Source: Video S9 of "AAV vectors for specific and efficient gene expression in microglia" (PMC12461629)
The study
The authors build adeno-associated virus (AAV) vectors intended to express genes in microglia, using the mouse Iba1 promoter and microRNA target sequences, and test them in the mouse brain, including in live imaging.

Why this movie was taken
It is one of several tests of whether the method suits live imaging of cell shape. C57BL/6J mice received the GFP vector in the motor cortex; 3-4 weeks later acute coronal slices (250-300 µm) were filmed at room temperature by spinning-disk confocal. Grey/white is GFP, a marker of cell shape, not of calcium. Single panel; each frame should be a maximum projection of a z-stack covering a putative single microglia (40-73 µm deep), so depth is flattened. ATP (100 µM) is bath-applied during the recording; its timing here is not stated. Frames are about 6 s apart if, as stated, conditions match Video S7 (about 32 min in total). Drift was corrected. Scale bar 10 µm.

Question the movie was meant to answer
How do the cell bodies and processes of GFP-expressing microglia behave over time in a slice exposed to ATP, if they change at all?

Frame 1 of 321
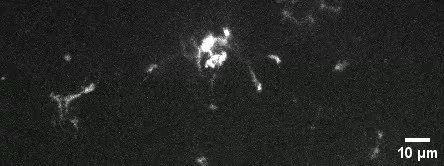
The cell at the centre is probably a microglia, the brain's resident immune cell, filling its cytoplasm with GFP made from the Iba1-promoter vector. In healthy tissue, microglia keep a small, fairly stationary cell body and continually extend and retract thin actin-driven processes that survey neurons, synapses and vessels. Damaged cells leak ATP, which microglia sense largely through the Gi-coupled receptor P2Y12; a local source draws processes toward it. Bath-applied ATP offers little direction, so the experiment asks whether the processes extend, ruffle or retract when the signal comes from all sides.

At this first time point, the cell has a compact, lobed central mass about 10-15 µm across and a few faint, thin processes. One ends in a brighter swelling some 15-20 µm away, and another fades toward an isolated spot, perhaps its own tip joined by a neck too thin or dim to detect. The central clumps may be thick cytoplasm, folded membrane or GFP-rich or autofluorescent inclusions; GFP alone cannot separate these. A forked fragment farther away could belong to this cell or a neighbour. Slicing itself injures tissue and releases ATP, so this may not be a truly resting cell, and one frame cannot show motility.

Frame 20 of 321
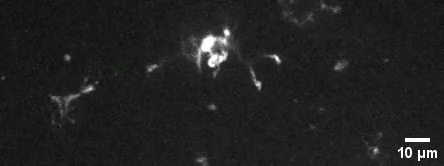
Over roughly two minutes, the cell remodels locally without moving. Its body stays in place, but the GFP-rich lobe on its lower side goes from a ragged clump to a more compact, partly ring-shaped mass. This probably reflects membrane and cytoplasm folding over, though a rotating lobe or a vacuole could look similar in projection. The faint process beneath it thickens and then shortens by perhaps 2-3 µm, while the process with the swollen tip keeps its length, so the branches are controlled individually, as expected if actin assembles and disassembles locally.

The curved tip beside the cell now shows a thin neck pointing back toward the body, which favours its being a process of this cell, although lower noise also helps reveal it. On the forked fragment, one arm sprouts fine twigs as a swelling near another branch disperses. This mix of growth and loss resembles ordinary surveillance; nothing yet marks a coordinated ATP response.

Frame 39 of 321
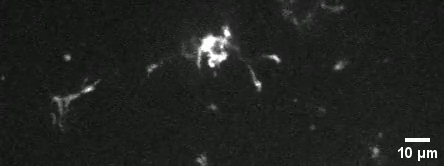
The cell keeps reshaping its surface over about two more minutes, while its body stays anchored. The lower lobe's ring opens into a lumpy band and the dark gap between the two lobes narrows. A ring this short-lived fits shifting folds of membrane and cytoplasm somewhat better than a stable vacuole, although projection could still mislead.

The small process beneath the lobe continues to withdraw: its link to the body thins about midway through the interval, leaving only a faint spot. It has probably collapsed or narrowed below detection, but GFP cannot show whether it was severed. Meanwhile, a faint strand appears on the body's flank, pointing toward the process with the swollen tip. This supports their being continuous, perhaps as cytoplasm enters the neck; that process barely changes length.

On the forked fragment, one tip advances by perhaps 1-2 µm while side twigs on another branch are lost and its fine branches become more distinct. Growth and loss remain local, with no coordinated response that could be attributed to ATP.

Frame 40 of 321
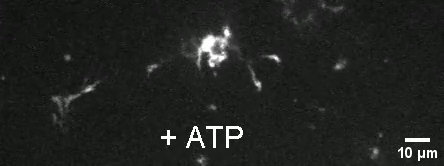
The cell now enters the ATP phase: the "+ ATP" label first appears here, roughly four minutes in if frames are 6 s apart. If it marks the start of application, the folding of the lower lobe and the independent growth and loss of branches seen so far are baseline behaviour, so the lack of an ATP response in the earlier notes was not a failure to respond.

Over this single interval, the body, the process with the swollen tip and the faint remnant beneath the lower lobe keep their shape and position. The slight dimming of the forked fragment's twigs is within frame-to-frame flicker.

No visible change is expected this soon. ATP must still wash in and diffuse 40-73 µm into the tissue, where ectonucleotidases such as CD39 convert it to ADP, the stronger P2Y12 agonist. In other slice studies, actin-driven shape changes follow over minutes.

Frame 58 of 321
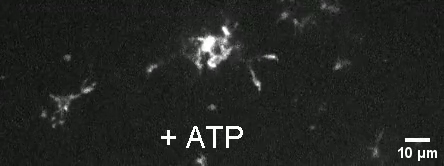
The cell stays near baseline for most of this interval, then rapidly reshapes its surface, probably as ATP or its product ADP reaches it. Until about 1.5 minutes after the label, the body and branches change little, apart from the remnant beneath the lower lobe fading away and the curved tip slowly straightening. Within the next 18 seconds or so, the body's edge becomes ragged with small projections, its flank strand becomes lumpy, and faint puncta appear beside the upper protrusion.

On the forked fragment, fine twigs give way to separate swellings at nearly the same time. Such near-simultaneous change in separate structures suits a bath-wide signal driving actin and membrane remodelling, perhaps through P2Y12. A focus shift is unlikely, because an immobile spot nearby keeps its brightness and sharpness as the cell changes.

The swollen-tip process keeps its length, while the curved tip draws in by about 1.5 µm as it straightens. Their faint necks converge, suggesting two branches of one stem, so the response is uneven within the cell.

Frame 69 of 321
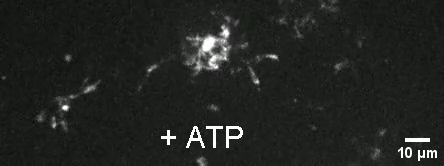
The cell continues the remodelling that began about a minute ago and spreads outward as it does so: its GFP-filled outline now covers about a quarter more area than before the response. Cytoplasm passes from thick clumps into a lacy mesh of strands and folds around a core that stays put. The lower lobe's blunt lump flattens and curls into a ridge within about 40 seconds, then breaks up again, and the upper protrusion changes from a smooth rod to a ragged tuft. These are probably actin-driven ruffles; ATP gave cultured microglia ruffled borders in other work [PMC7290360], although projection cannot exclude cups or vacuoles.

Responses still differ by branch. A stub grows a few micrometres from the flank facing the paired branches, then its link fades, while the opposite flank pushes out by about 3 µm. Farther out on that side, a compact swelling draws out into a thin process with a faint tip beyond it. In contrast, the swollen tip's bright end starts to recede, by 2-3 µm, leaving a faint spot where the tip had been. On the forked fragment, GFP concentrates in one spot as neighbouring branches fade and one arm advances about 2 µm. Growth in opposing directions fits a bath-wide stimulus.

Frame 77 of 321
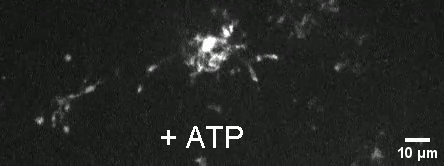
The cell keeps its ATP-phase remodelling going for another 45-50 seconds, building and collapsing surface folds around a fixed core. The lower lobe's ridge opens within about 20 seconds into thin rims around dark spaces, and a smaller coil then forms on one side. The upper tuft becomes a hollow loop, which lengthens outward and splits into two prongs. A loop that opens suits a curved ruffle or cup better than a closed vacuole, but without a membrane or uptake marker, fluid uptake is only a guess.

The flank stub regains its link to the body, so its earlier fading was probably a thinned neck rather than severing. On the opposite side, the body's lower flank keeps advancing, and along the thin process farther out, cytoplasm gathers into a compact distal bead as the stretch behind it dims. The curved branch likewise gains a swelling at its inner end, whereas the swollen tip's bright end recedes by about another micrometre. On the forked fragment, the bright focus disperses while an outer tip brightens. GFP is thus being redistributed locally, with growth at some sites and emptying at one branch tip.

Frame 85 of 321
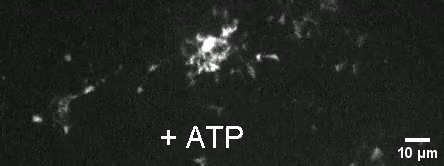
The cell stays in its ATP-phase remodelling, and surface folds keep forming and collapsing within tens of seconds. The lower lobe's coil rounds into a compact, bowl-like mass over about 30 seconds, then breaks into a lumpy band in the last 12-18 seconds. Such quick turnover again suits actin-driven ruffles or cups better than a lasting vacuole. The upper tuft's two prongs give way to one longer, hooked projection, so growth continues there.

The swollen-tip branch does the reverse. Its bulb spreads into a dim spindle whose end slides inward by about 3 µm, making 6-7 µm since the response began. A faint spot stays at the old tip, so the branch has probably emptied its outer stretch and left a thin remnant rather than withdrawn completely. The flank stub fades to faint puncta. Beneath the spindle, a faint arch joins small puncta, possibly a new fold.

On the forked fragment, lower branches blur into haze while its outer tip becomes compact and bright. Faint beads now extend from its upper arm toward the central cell, perhaps a thin process growing or becoming beaded. The core remains fixed, so extension and withdrawal run side by side in one cell.

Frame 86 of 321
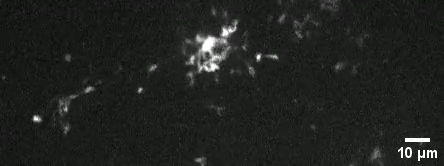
The cell is still in its ATP-phase state, although the "+ ATP" label disappears here after about 4.5 minutes. If the label tracks drug delivery, washout may start now, but it could equally be an annotation shown for a set time, so later changes cannot simply be called recovery.

Over this single interval, the core, the lumpy lower lobe, the hooked upper projection and the paired branches stay in place. The faint processes hanging beneath the lower lobe, the arch near the swollen tip and the beads leading from the forked fragment vary only about as much as neighbouring frames do.

Even if delivery has stopped, no immediate reversal is expected. ATP and ADP must diffuse out of the tissue or be broken down, and ruffles need time to disassemble. Ectonucleotidases eventually yield adenosine, which in other work can drive process retraction through A2A receptors in activated microglia; nothing here shows that yet.

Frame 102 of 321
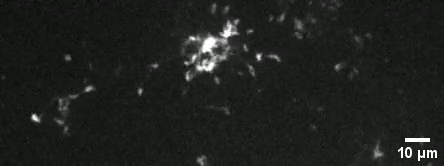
The cell speeds up its surface remodelling again during the 1.5 minutes after the ATP label disappears, so any washout has not yet visibly ended the response. ADP remaining in the tissue, P2Y12 signalling already under way, or the fall in nucleotide itself could drive this. The lower lobe gathers into a dense bar, contracts into a knob within about a minute, then reopens into lumpy folds around small dark spaces. This repeated cycle suits actin-driven ruffling or cup formation.

The upper projection keeps its slender, hooked form at first, then thickens and splays into several prongs in the last 18 seconds or so. On the opposite flank, a thin rim forms around a dark space. Below it, the hazy process condenses into a small hollow swelling as a faint outer haze pushes about 3-4 µm farther out, continuing a slow advance of roughly 2 µm/min since the response began. Processes in another slice study moved toward ATP at about 1-1.5 µm/min [PMC10929239].

The swollen-tip branch stays in its shortened form, with a faint spot still marking its old tip, and the curved branch bends slightly at its outer end. Farther below the cell, a ragged patch becomes a thin strand with a brighter tip, possibly a process whose origin is unclear. The core remains fixed.

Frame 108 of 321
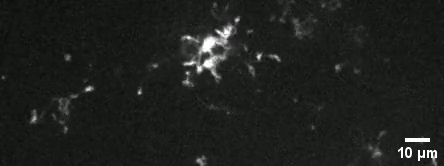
The cell shifts within about 35 seconds from broad folds toward narrow, outward-pointing projections, while its core stays fixed. On the flank away from the paired branches, two ragged patches sharpen into thin spikes a few micrometres long, mostly within 18-24 seconds, and the upper one now reaches the body. Actin bundling into finger-like protrusions could explain this, but a thin sheet seen edge-on would look similar. Raised cAMP is thought to favour microglial filopodia, and P2Y12 couples to Gi, which lowers cAMP; whether falling ADP contributes here is only a guess.

The lower lobe's dark space closes again, and a strand joins it to the spot beneath. That spot barely moves, so cytoplasm probably filled an existing thin neck. The hollow swelling nearby collapses into a knob and splays at its end as it moves outward, which argues against a stable vacuole.

The upper tuft's prongs become narrower and the paired branches hold steady, one of them still shortened. On the forked fragment, the bright outer tip disperses, while a separate process near the scale bar grows a side arm. The cell is now changing shape as fast as at any time since ATP, about three times its early rate, but still without overall retraction.

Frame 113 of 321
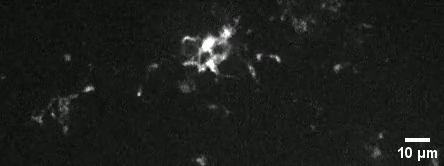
The cell continues to turn over fine protrusions within about 30 seconds, while its core and the stout spike on its flank stay in place. The spike's lower neighbour moves its outer end about 2 µm farther out as it flattens into a slanted band and spreads into a dim haze. Because the haze advances as its link to the body dims, it has more likely opened into a thin veil than collapsed.

Beneath the lower lobe, the projection's end bends toward the paired branches, and a very thin strand about 6-7 µm long appears beyond it in the last 6 seconds. Filopodia usually grow far more slowly, so an existing strand probably filled with cytoplasm or swung into view. Nearby, a knob briefly becomes a ring and closes again, as a transient fold would.

The swollen-tip branch narrows into a spindle, and a fine tail now runs from it toward the faint spot at its old tip. The outer stretch that emptied during the ATP phase therefore probably survived as a thin process. Between the cell and the forked fragment, a faint arc now joins two spots, probably revealing one process with a thin neck. Gain and loss remain mixed, without overall retraction.

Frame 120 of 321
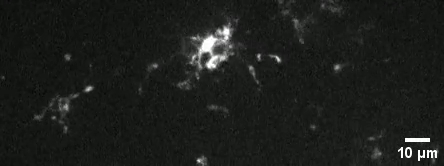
The cell withdraws several of its narrow projections within about 40 seconds and folds their cytoplasm back toward a fixed core, while other protrusions re-form. The lower lobe's pointed projection and the thin strand beyond it are gone within 12 seconds or so, leaving a rounded mass. The stout flank spike, until now one of the steadier projections, breaks into a ragged mesh, and the hooked rim above it straightens, then shortens.

The dim haze beneath the flank briefly resembles a ring, then flattens and gains a beaded link to the body in the last 6-12 seconds. Regaining a link in place supports its being a thin veil on a dim neck.

Two dark spaces within the body persist throughout, unlike the faster folds; they could be vacuoles or gaps between thicker strands. The swollen-tip branch begins to refill its emptied outer stretch, the curved branch holds steady, and the process toward the forked fragment loses its bright tip. A neighbouring cell's fragment above extends a thin process several micrometres, so this is not general retraction.

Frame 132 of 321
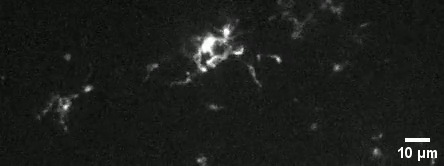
The cell now gathers thin, veil-like cytoplasm into compact knobs and narrow processes over about 70 seconds, around a core that stays fixed. On the flank facing the paired branches, a faint tuft emerges within about 24 seconds, spreads into a lacy loop, then condenses into a bright, curved knob roughly 4-5 µm beyond the body. That order, spread first and condense later, suits a ruffle or cup folding on itself, although a sheet turning edge-on would also brighten.

On the opposite side, the dim haze sharpens into a thin, beaded process about 8-9 µm long, supporting the earlier reading of a veil on a dim neck. The upper tuft rounds into a knob bearing fine spikes, probably bundled actin.

The swollen-tip branch refills outward by about 3 µm, recovering nearly half of what it lost, and a faint arc now leads to it from the body, strengthening the case for continuity. The two dark spaces persist, but the lower one is reshaped as its bordering strand moves, which slightly favours a gap between strands over a vacuole. Remodelling continues on opposing sides, without general retraction.

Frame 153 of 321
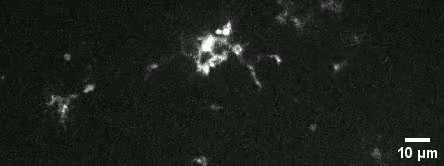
The cell withdraws one process over about 90 seconds and recovers its cytoplasm, while the core and paired branches stay in place. The beaded process opposite those branches initially reaches about 14 µm beyond the lower lobe, counting its dim neck. It straightens, shortens and broadens at its base, then merges with the lobe, where a bright knob forms. Stepwise shortening into the body fits retraction, probably by actin disassembly and myosin-driven contraction, better than thinning below detection.

On the facing flank, the bright knob opens into a crescent and loop, compacts, then becomes a ring about 4 µm across that lasts the final 24 seconds or so. This fits a ruffle closing into a cup, possibly a macropinosome, but GFP cannot show whether it seals. A faint strand now leads from near this ring to the swollen-tip branch, further supporting continuity.

The upper tuft gains a second knob, and the two dark spaces persist. With the paired branches holding, this is selective withdrawal rather than a uniform ATP or adenosine effect.

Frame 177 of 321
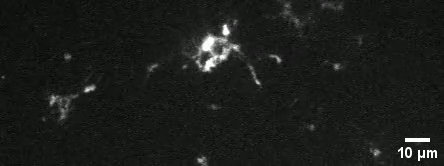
The cell refills one branch with cytoplasm over about 2.5 minutes while dismantling the folds at that branch's base, around a fixed core. The ring on the flank persists for about 24 seconds, collapses in place into a small spiky knot by about 48 seconds, then draws out along the swollen-tip branch. In the last 24-30 seconds a continuous strand links body to tip. This makes their continuity nearly certain, and the tip hardly advances, so an existing neck probably filled. Collapse without inward movement makes the macropinosome suggested earlier less likely than an open cup or fold in the stem.

The lower lobe's knob breaks up, a smooth curved strand sweeps beneath it at about 1.5 minutes, and this gathers back into knobs that rejoin the lobe. That strand leaves the lower dark space open on one side, further favouring a gap over a vacuole. A separate spot appears beside the lobe, then dims. The upper tuft's two knobs become one. Roughly nine minutes after the ATP label disappeared, local remodelling continues without general retraction.

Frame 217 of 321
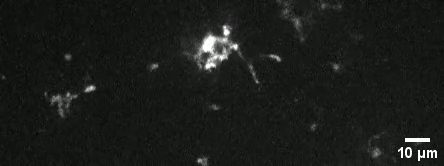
The cell settles into a quieter state over about four minutes, holding its main lobes, upper knob and paired branches where ATP-phase folds had turned over within tens of seconds. Both its outline area and its rate of shape change are now back near their levels before ATP. Falling ATP and ADP could explain this, about 13 minutes after the label disappeared, but so could receptor desensitization.

Small remodelling continues. The swollen-tip branch's neck thins to near invisibility within about 80 seconds while its outer segment stays put, then refills in the last 40 seconds or so, so fading again reflected low cytoplasm rather than severing. Its faint original tip also brightens again, so the branch regains most of the reach it had before ATP. A faint strand briefly runs from this neck toward the curved branch, supporting a shared stem. The upper knob ends with fine spikes.

The rounded upper dark space endures, whereas strands and haze partly fill the lower one, so only the upper remains a good vacuole candidate.

Farther away, a fragment above sends out a faint process by roughly 5 µm early in the interval, which dims and later thickens nearer its base, and another near the scale bar sprouts a curved one in the second half. Motility therefore persists in the slice.

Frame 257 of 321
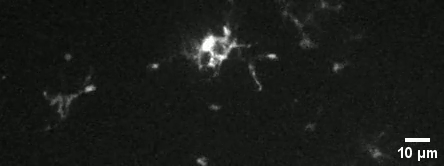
The cell grows a new process over these four minutes while keeping its core and main lobes in place. The knob at the base of the swollen-tip branch first tapers to a short point and draws back. Then, in the last 50 seconds or so, it puts out a straight process that ends about 6 µm long with a small tip. This suits actin-driven extension, perhaps helped by cytoplasm filling a thin strand. That such growth occurs about 17 minutes after the label disappeared argues against the slice simply becoming exhausted, and resembles surveillance more than the earlier broad ruffling.

The swollen-tip branch's neck fades, weakly returns and fades again, yet its tip stays put and regains a small bead. The curved branch straightens and shortens by 1-2 µm, while fine projections emerge beneath the lower lobe.

A bright fold briefly crosses the upper dark space and the lower one reopens, so the upper space is no longer the clearly better vacuole candidate.

The forked fragment's upper arm joins its outer swelling. Below it, separate faint beads link up with the fragment into a thin process about 12 µm long; because the far beads appear first, an existing strand probably filled. The neighbouring fragment's process advances, then rounds at its tip. Motility is therefore preserved in several places.

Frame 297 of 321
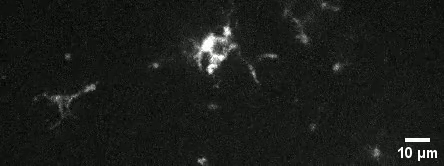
The cell takes back the process it had just grown, so that extension was a brief probe. Within about 40-50 seconds the roughly 6 µm process is gone and its base has broadened; the base then condenses into a bright knob, which hooks and later dims. Cytoplasm returning to the base suggests retraction, probably by actin disassembly and contraction, although a thin remnant could remain below detection.

A faint strand repeatedly links this base to the curved branch, strengthening the shared-stem reading. The curved branch draws in by about 1.5 µm and regains most of it. The swollen-tip branch loses its terminal bead partway through and becomes a slender rod whose bright end lies about 3-4 µm short of the old tip, with only a faint trace beyond, much as it emptied during the ATP phase. Beneath the lower lobe, a fine projection fades to puncta. The lobe and side strand then enclose the lower dark space and separate again as the lobe's end forms a knob, which further favours a gap over a vacuole.

On the forked fragment, one arm advances about 4 µm and a lower branch fills in, whereas the fragment near the scale bar loses its curved process. About 21 minutes after the label disappeared, growth and loss still coexist, as in surveillance.

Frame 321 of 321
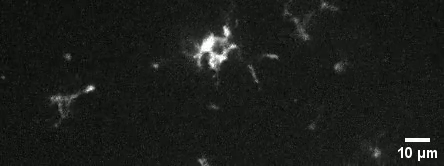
The cell ends the recording still motile, folding its lower lobe and re-forming a fine process over about 2.4 minutes while its core stays fixed. The lobe's knob unrolls into a hook within about 50 seconds, closes around a small hollow and then compacts. Beneath it, where only puncta remained, a thin strand about 5 µm long links up after roughly 70 seconds, through regrowth or refilling of a dim neck.

The swollen-tip branch's neck empties again in the last 50 seconds or so, yet its outer segment holds its reach. The forked fragment retracts one arm by about 6 µm, more than undoing its recent advance, as its opposite tip rounds into a bright bulb. The fragment above becomes more clearly branched.

About 23 minutes after the label disappeared, the cell has thus shown an uneven burst of spreading and surface remodelling that began during the labelled ATP phase, was fastest shortly after the label went, and faded into quiet local growth and loss near its starting rate, without general retraction. With one cell and no vehicle control here, ATP remains a probable cause.

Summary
Microglia survey tissue with actin-driven processes and sense ATP and its product ADP, largely through P2Y12. Here the GFP-filled cell, probably a microglia, keeps a fixed core throughout. For the first 4 min, it folds its lower lobe and independently extends and shortens fine branches. The ATP label appears at about 4 min. About 1.5 min later, clumped cytoplasm spreads into a ragged mesh, the cell's outline grows by about a quarter, and the lobe and upper projection form loops, ridges and tufts that turn over within tens of seconds. These are probably ruffles or open cups. One flank slowly extends a process to about 13 µm, while the swollen-tip branch empties its outer 6-7 µm. The label disappears at about 8.5 min, but shape change peaks after that, at about 10-11.5 min, when narrow spikes dominate. The long process withdraws by about 15 min, and outline and motility return to near baseline by about 18 min. Later changes are quieter, although one roughly 6 µm process grows and is withdrawn. The final cell resembles the initial one. Times assume 6 s per frame.

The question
The movie answers this largely for one cell. The cell body stays anchored while its surface and processes remain motile before, during and after the labelled ATP phase (frames 1-39, 40-85 and 86-321). The rate of shape change rises two- to threefold between frames 53 and 132, is highest at frames 99-115, and is back near baseline from about frame 178. The response is uneven: lobes ruffle, one flank extends, one branch tip empties and later refills, without general retraction or clear directed migration. Two neighbouring GFP-filled fragments speed up in the same periods and an immobile spot does not, so a focus change is unlikely. Two other ATP recordings from this study show a similar delayed, reversible burst, which strengthens ATP as the probable cause. GFP-filled cells also ruffle vigorously in a recording without an ATP label, and vehicle control, receptor test and confirmed cell identity are all missing here.

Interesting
1. The response comes in two bursts, one about 1.5 min after the label appears and a larger one about 1.5-3 min after it disappears; the same two-step pattern occurs in two other ATP recordings. A fall in ATP or ADP may itself trigger remodelling. I am fairly sure of the pattern, but the label may not mark the true exposure and the mechanism is a guess. Vary the ATP exposure time, track wash-in with a dye, and block P2Y12 or A2A.

2. The swollen-tip branch empties its outer 6-7 µm during ATP, yet a faint spot stays at the old tip and the branch later refills toward it; its neck also repeatedly fades and returns. A thin, persistent process may act as a track for cytoplasm. I am fairly sure of continuity, less sure of flow. Use a membrane marker with cytosolic GFP, and photoactivate GFP in the body.

3. Broad folds give way to spikes around frame 108, in the second burst. Falling P2Y12 signalling and rising cAMP could favour filopodia. The shape change is moderately certain, but this cause is speculative, and edge-on sheets could mimic spikes. Combine a cAMP sensor with F-actin imaging during timed ATP washout, with vehicle controls.

